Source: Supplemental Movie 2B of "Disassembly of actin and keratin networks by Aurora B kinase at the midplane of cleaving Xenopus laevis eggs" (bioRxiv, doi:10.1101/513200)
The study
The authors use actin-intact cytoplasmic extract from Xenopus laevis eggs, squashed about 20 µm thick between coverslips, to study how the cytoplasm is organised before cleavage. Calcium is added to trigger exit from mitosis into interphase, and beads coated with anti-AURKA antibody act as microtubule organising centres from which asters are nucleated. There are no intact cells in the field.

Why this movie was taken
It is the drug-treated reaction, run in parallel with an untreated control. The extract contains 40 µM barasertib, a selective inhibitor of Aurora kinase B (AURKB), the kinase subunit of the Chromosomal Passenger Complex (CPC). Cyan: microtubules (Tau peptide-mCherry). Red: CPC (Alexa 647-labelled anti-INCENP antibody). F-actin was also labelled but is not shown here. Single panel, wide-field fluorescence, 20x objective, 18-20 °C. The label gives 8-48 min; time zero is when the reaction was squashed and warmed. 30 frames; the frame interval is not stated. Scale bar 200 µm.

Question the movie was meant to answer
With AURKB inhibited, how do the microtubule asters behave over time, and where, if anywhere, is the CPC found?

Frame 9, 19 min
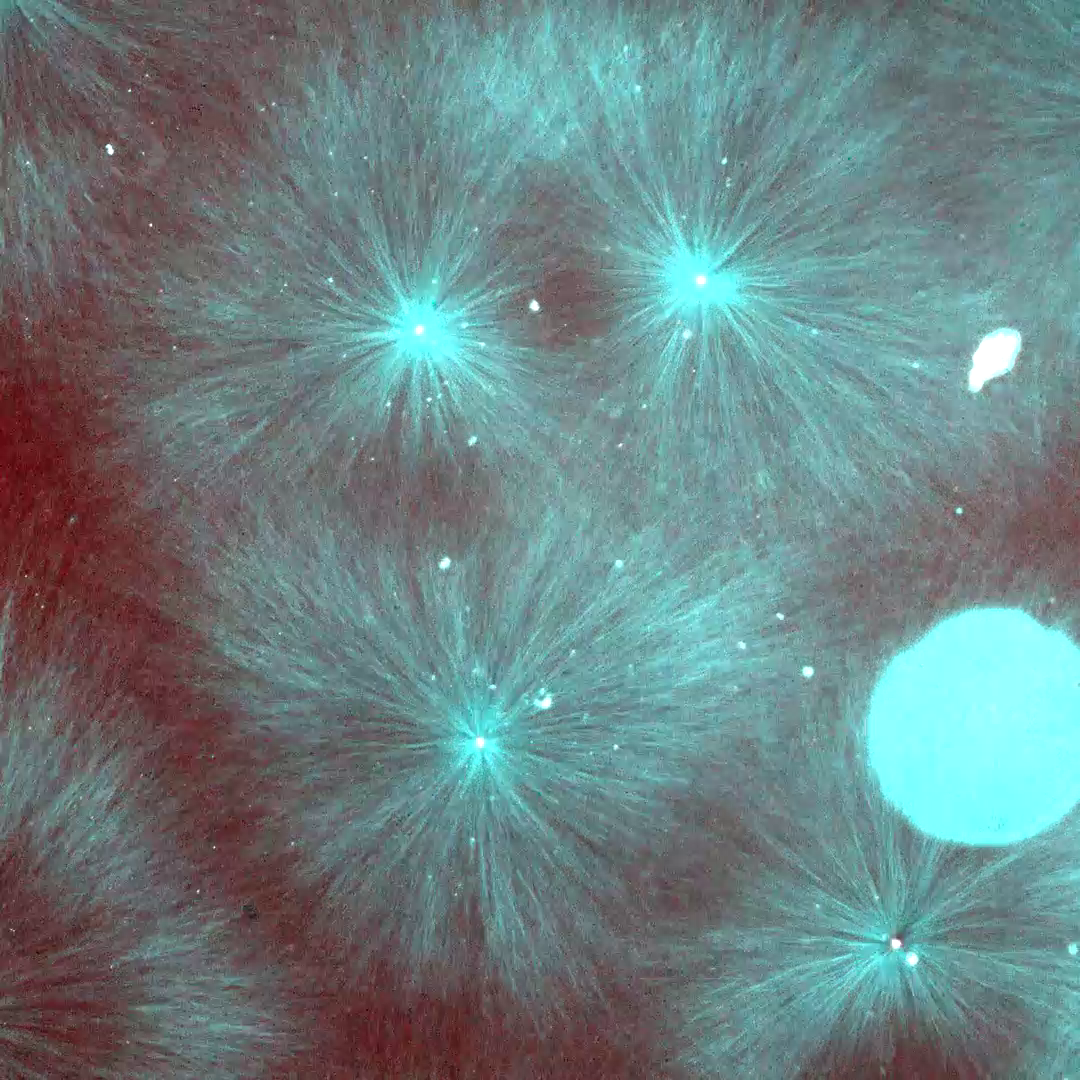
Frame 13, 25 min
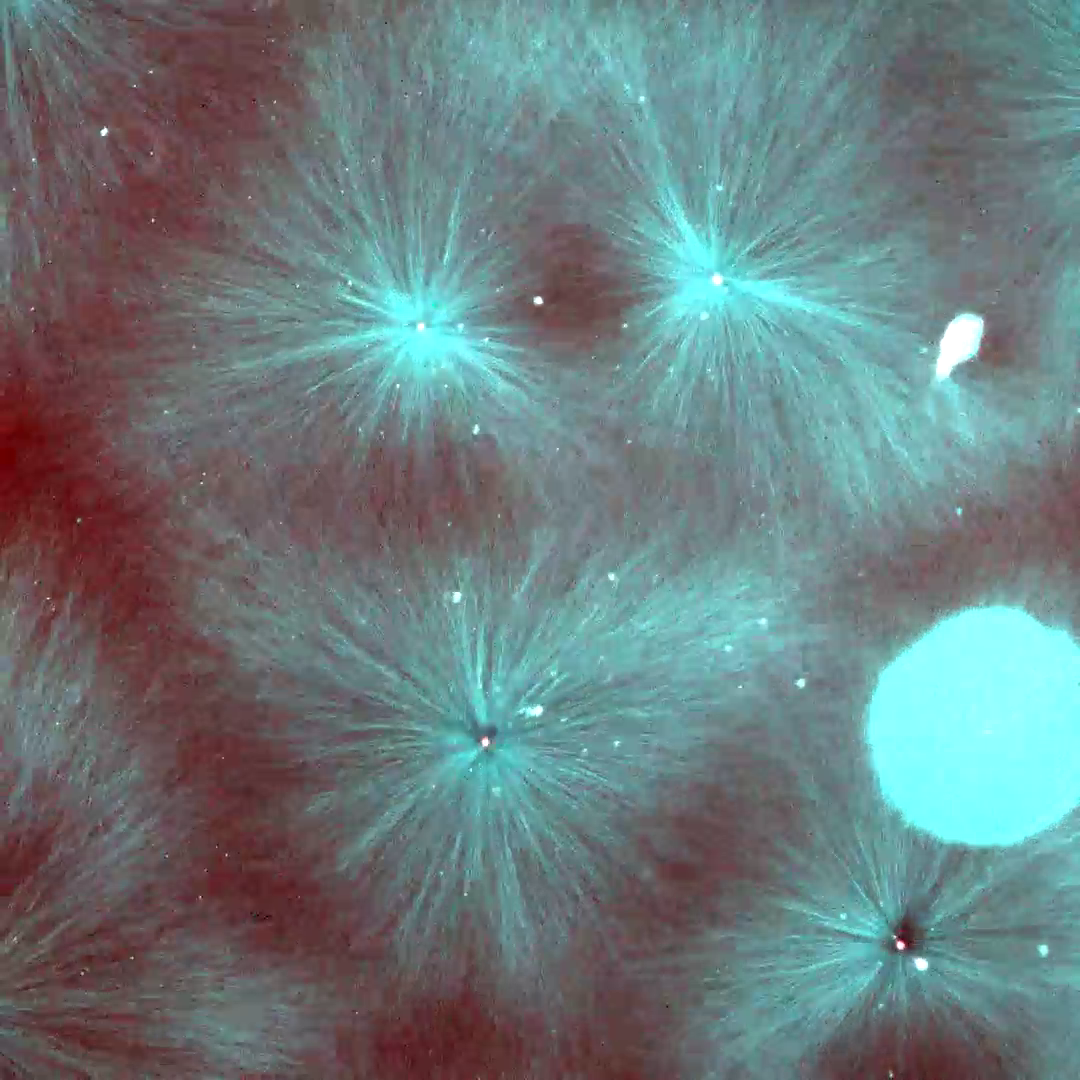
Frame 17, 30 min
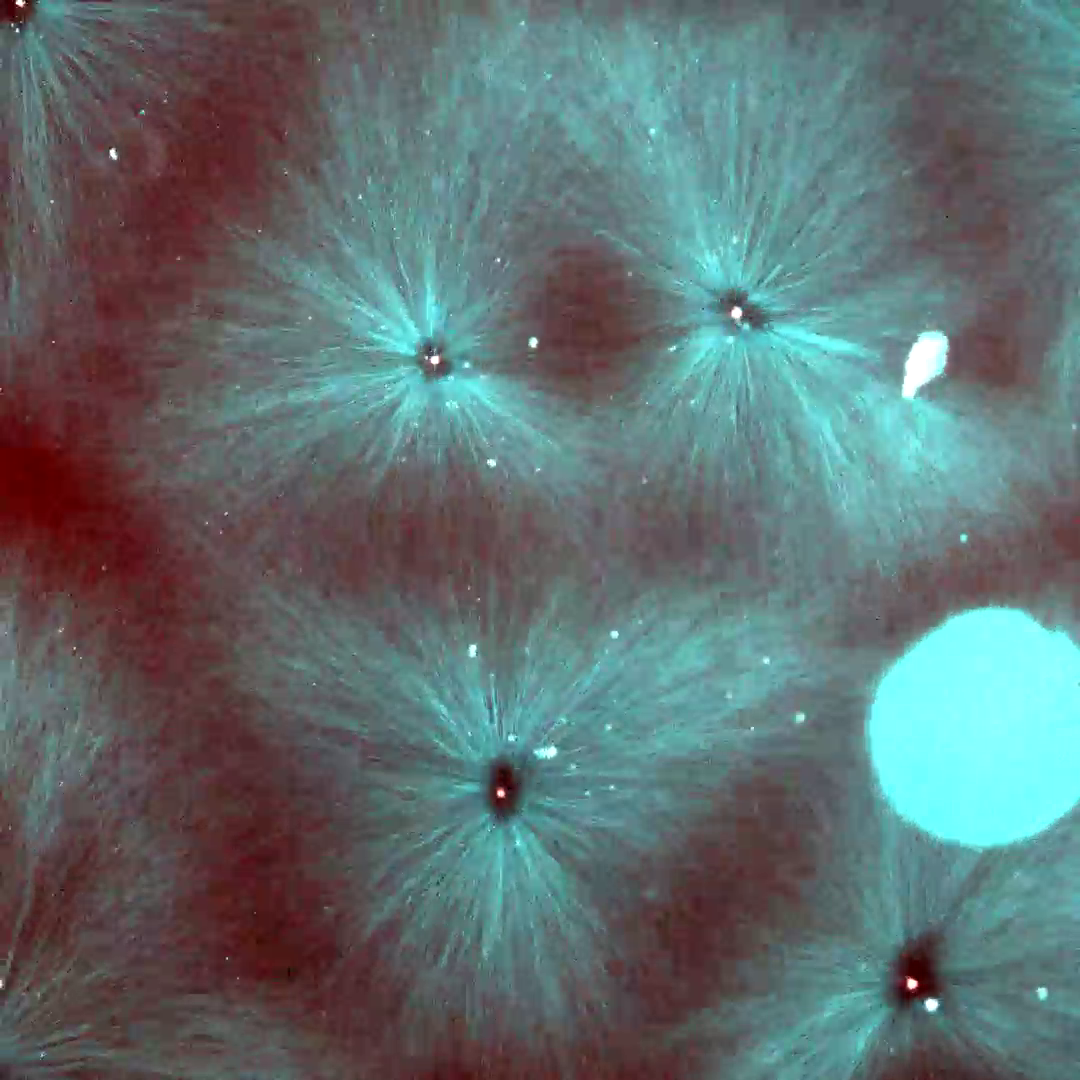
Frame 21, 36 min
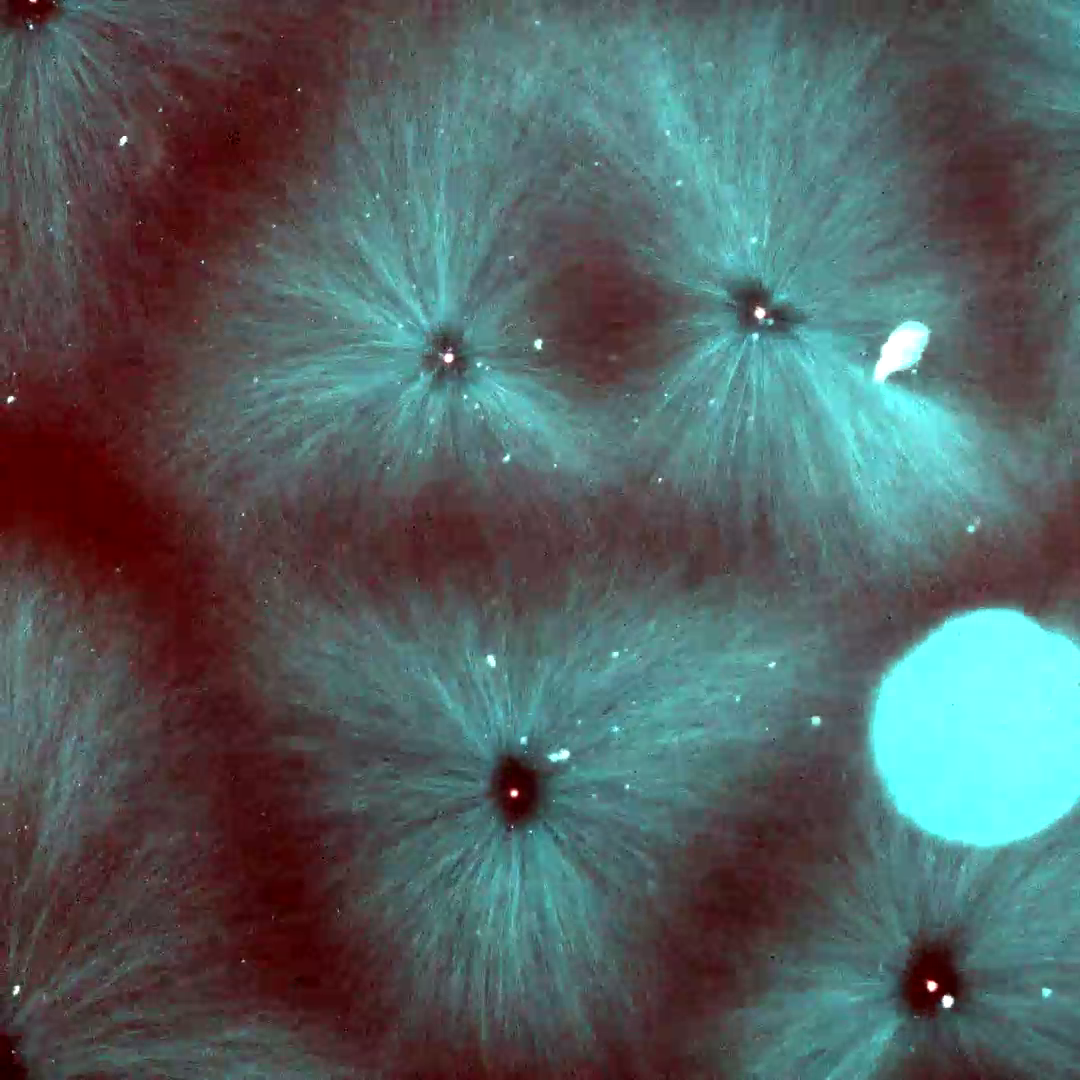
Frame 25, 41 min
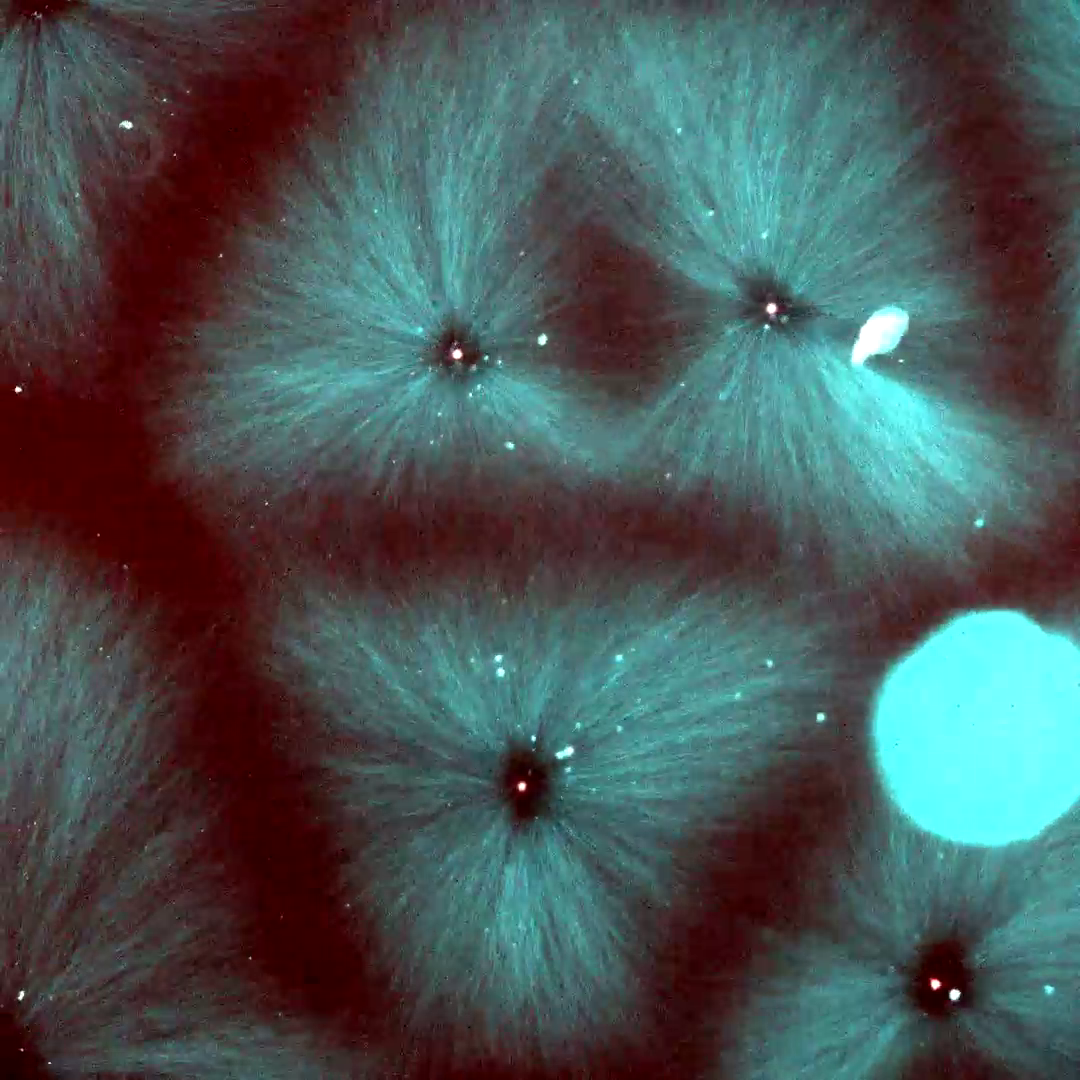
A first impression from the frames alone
Sharp microtubule-poor gaps form near aster midlines without a CPC line, and the closest pair stays joined as one compartment. Seen: peripheries are nearly continuous at some contacts at 19 min, then a connected network of gaps deepens to 48 min with no INCENP line. The gap above the lower aster lies roughly midway between the beads, slightly nearer the upper pair. The upper beads, which began about 200 µm apart, remain linked around an internal pocket, while asters whose beads are roughly 400 µm apart separate fully. Established: CPC lines normally mark and maintain aster boundaries. Inference: a later contractile or length-limiting process may make Voronoi-like compartments without CPC, with early spacing or contact time deciding which asters share one. This is one field and one close pair.

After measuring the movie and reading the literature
Microtubule gaps form between asters without Aurora B
With Aurora B blocked, the microtubule asters in this one field of frog egg extract still end up separated by broad microtubule-poor gaps, although the usual boundary protein line is missing and the actin between them stays; the paper already says that some such late, weaker boundaries form.

Neighbouring microtubule asters in frog egg extract are normally kept apart by a line of Chromosomal Passenger Complex (CPC). Here its kinase, AURKB, is inhibited. The first reader saw gaps opening without that line, and a close pair staying joined. The cause cannot be tested: no movie perturbs Kif4A, PRC1, dynein or actin in this condition, and only this one field shows microtubules with the drug.

Gaps are present in 4 of 4 bead pairs. At 48 min the microtubule signal in them is 0-0.14 of the flanks, though clipping overstates this. In one pair the asters were nearly continuous before the gap opened. Figure 1B shows the same gaps with other scaling. Red signal is lower in the gaps in 4 of 4 pairs and higher in 7 of 7 control pairs. Actin stays at 0.88-0.94 of the flanks in 4 of 4 gaps, against zero on the display in 6 of 6 control pairs. So in this field microtubule loss is uncoupled from actin clearing.

Three parts of the description need narrowing. The gaps are about 100 µm broad, not sharp. The one traced above the lower aster lies 35 µm nearer the upper pair than equidistance. And the close pair is not simply joined: it has a pocket on its axis, deepest of the four pairs at 16-27 min and shallowest at 48 min, with bridges beside it.

The authors already report that some asters form less robust boundaries late in barasertib, likely through pruning by PRC1E and Kif4A. I tested whether clearing favours head-on contacts, as such pruning should. At oblique contacts the 48 min gap was weaker in 2 of 4 pairs but not clearly in the other 2, and several control boundaries also weaken off axis. The test does not support it, so general late thinning of aster edges remains a strong rival. Contraction is less likely, since bead distances rise little and the actin is not torn, but debris moving towards one upper bead shows some traction.

Elsewhere, compartments form despite barasertib in bead-free extract (PMC12516129), while Aurora B inhibition prevented midplane microtubule depletion in cycling extract (PMC13640693). Figure 2C, a different barasertib field, shows no comparably deep gaps.

What is left as new is a measurement of a stated effect and one incomplete boundary, beside moving debris. More close pairs with barasertib, with and without Kif4A, would be needed.

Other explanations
1. General late microtubule loss, sliding or release from beads, emptying sparse aster edges first (35%). For: flanks dim, bead holes appear, broad gaps, clearing at oblique contacts in 2 of 4 pairs. Against: aster bodies keep radial arrays; part of the dimming may be bleaching. It may act together with pruning.
2. Contraction of asters by actomyosin or dynein (10%). Against: actin is not cleared or torn in 4 of 4 gaps; from frame 3 to 29, L to upper-bead distances rise only from 342 to 371 and from 421 to 458 µm. For: a 6-12% actin dip at 48 min; debris closes on bead UR from 306 to 73 µm, so the gel is under some traction.
3. Display scaling only (5%). Excluded for UL-L, not for the late deepening of the UL-UR pocket.
Also: spacing decides joining, as the first reader proposed. Untestable, 1 close pair. The control close pair (181-198 µm at start) has a boundary with 0.16-0.45 ratios over most of its length but 0.92 at 203 µm off axis.
Also: residual AURKB below detection is not excluded, though actin clearing, a sensitive readout, is absent.

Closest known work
Nearest: source preprint 10.1101/513200 (opened): late AURKB-independent microtubule boundaries and a proposed mechanism. Left as new: only the measurements and the incomplete boundary of one close pair.
PMC12516129 (passages opened): 40 µM barasertib delays but does not abolish compartments, whose borders are microtubule-depleted; no centrosome-like beads.
PMC13640693 (passages opened): partial or timed Aurora B inhibition prevented local depletion of microtubules, F-actin and mitochondria at the midplane in cycling extract; here microtubules deplete late.
PMC7759381 (passages opened): AURKB inhibitor 'completely blocked MTOC movement (not shown)'; here 1 pair separates by 58 µm, mostly bead UR approaching debris, so not a contradiction.
PMC5207775 (opened by keyword): nothing on such boundaries found. PMC6200392 (abstract only): PRC1/Kif4A sliding and stalling in vitro.
Nguyen 2014, Nguyen 2018 and Field 2015 did not come up in the searches; known only through the source text.

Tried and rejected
Exact Voronoi placement: rejected for the one boundary traced (35 µm offset). INCENP line at the gaps: not found in 4 of 4. Bleaching or scaling only: rejected for UL-L, not for the late UL-UR pocket. Actin tearing: not seen in 4 of 4. My own head-on-selective reading: tested by contact angle and not supported, 2 of 4 for and 2 of 4 against. My earlier statement that the close pair has the deepest gap through 25 min was incomplete: before contact (14 min) L-BR was deeper, and at 48 min UL-UR is the shallowest. Contradiction of PMC7759381: not claimed. Tracking in a check failed for L and BR, and a check frame 1 was wrong for several beads; frame 3 values are used instead, with checks for the UL-UR start.

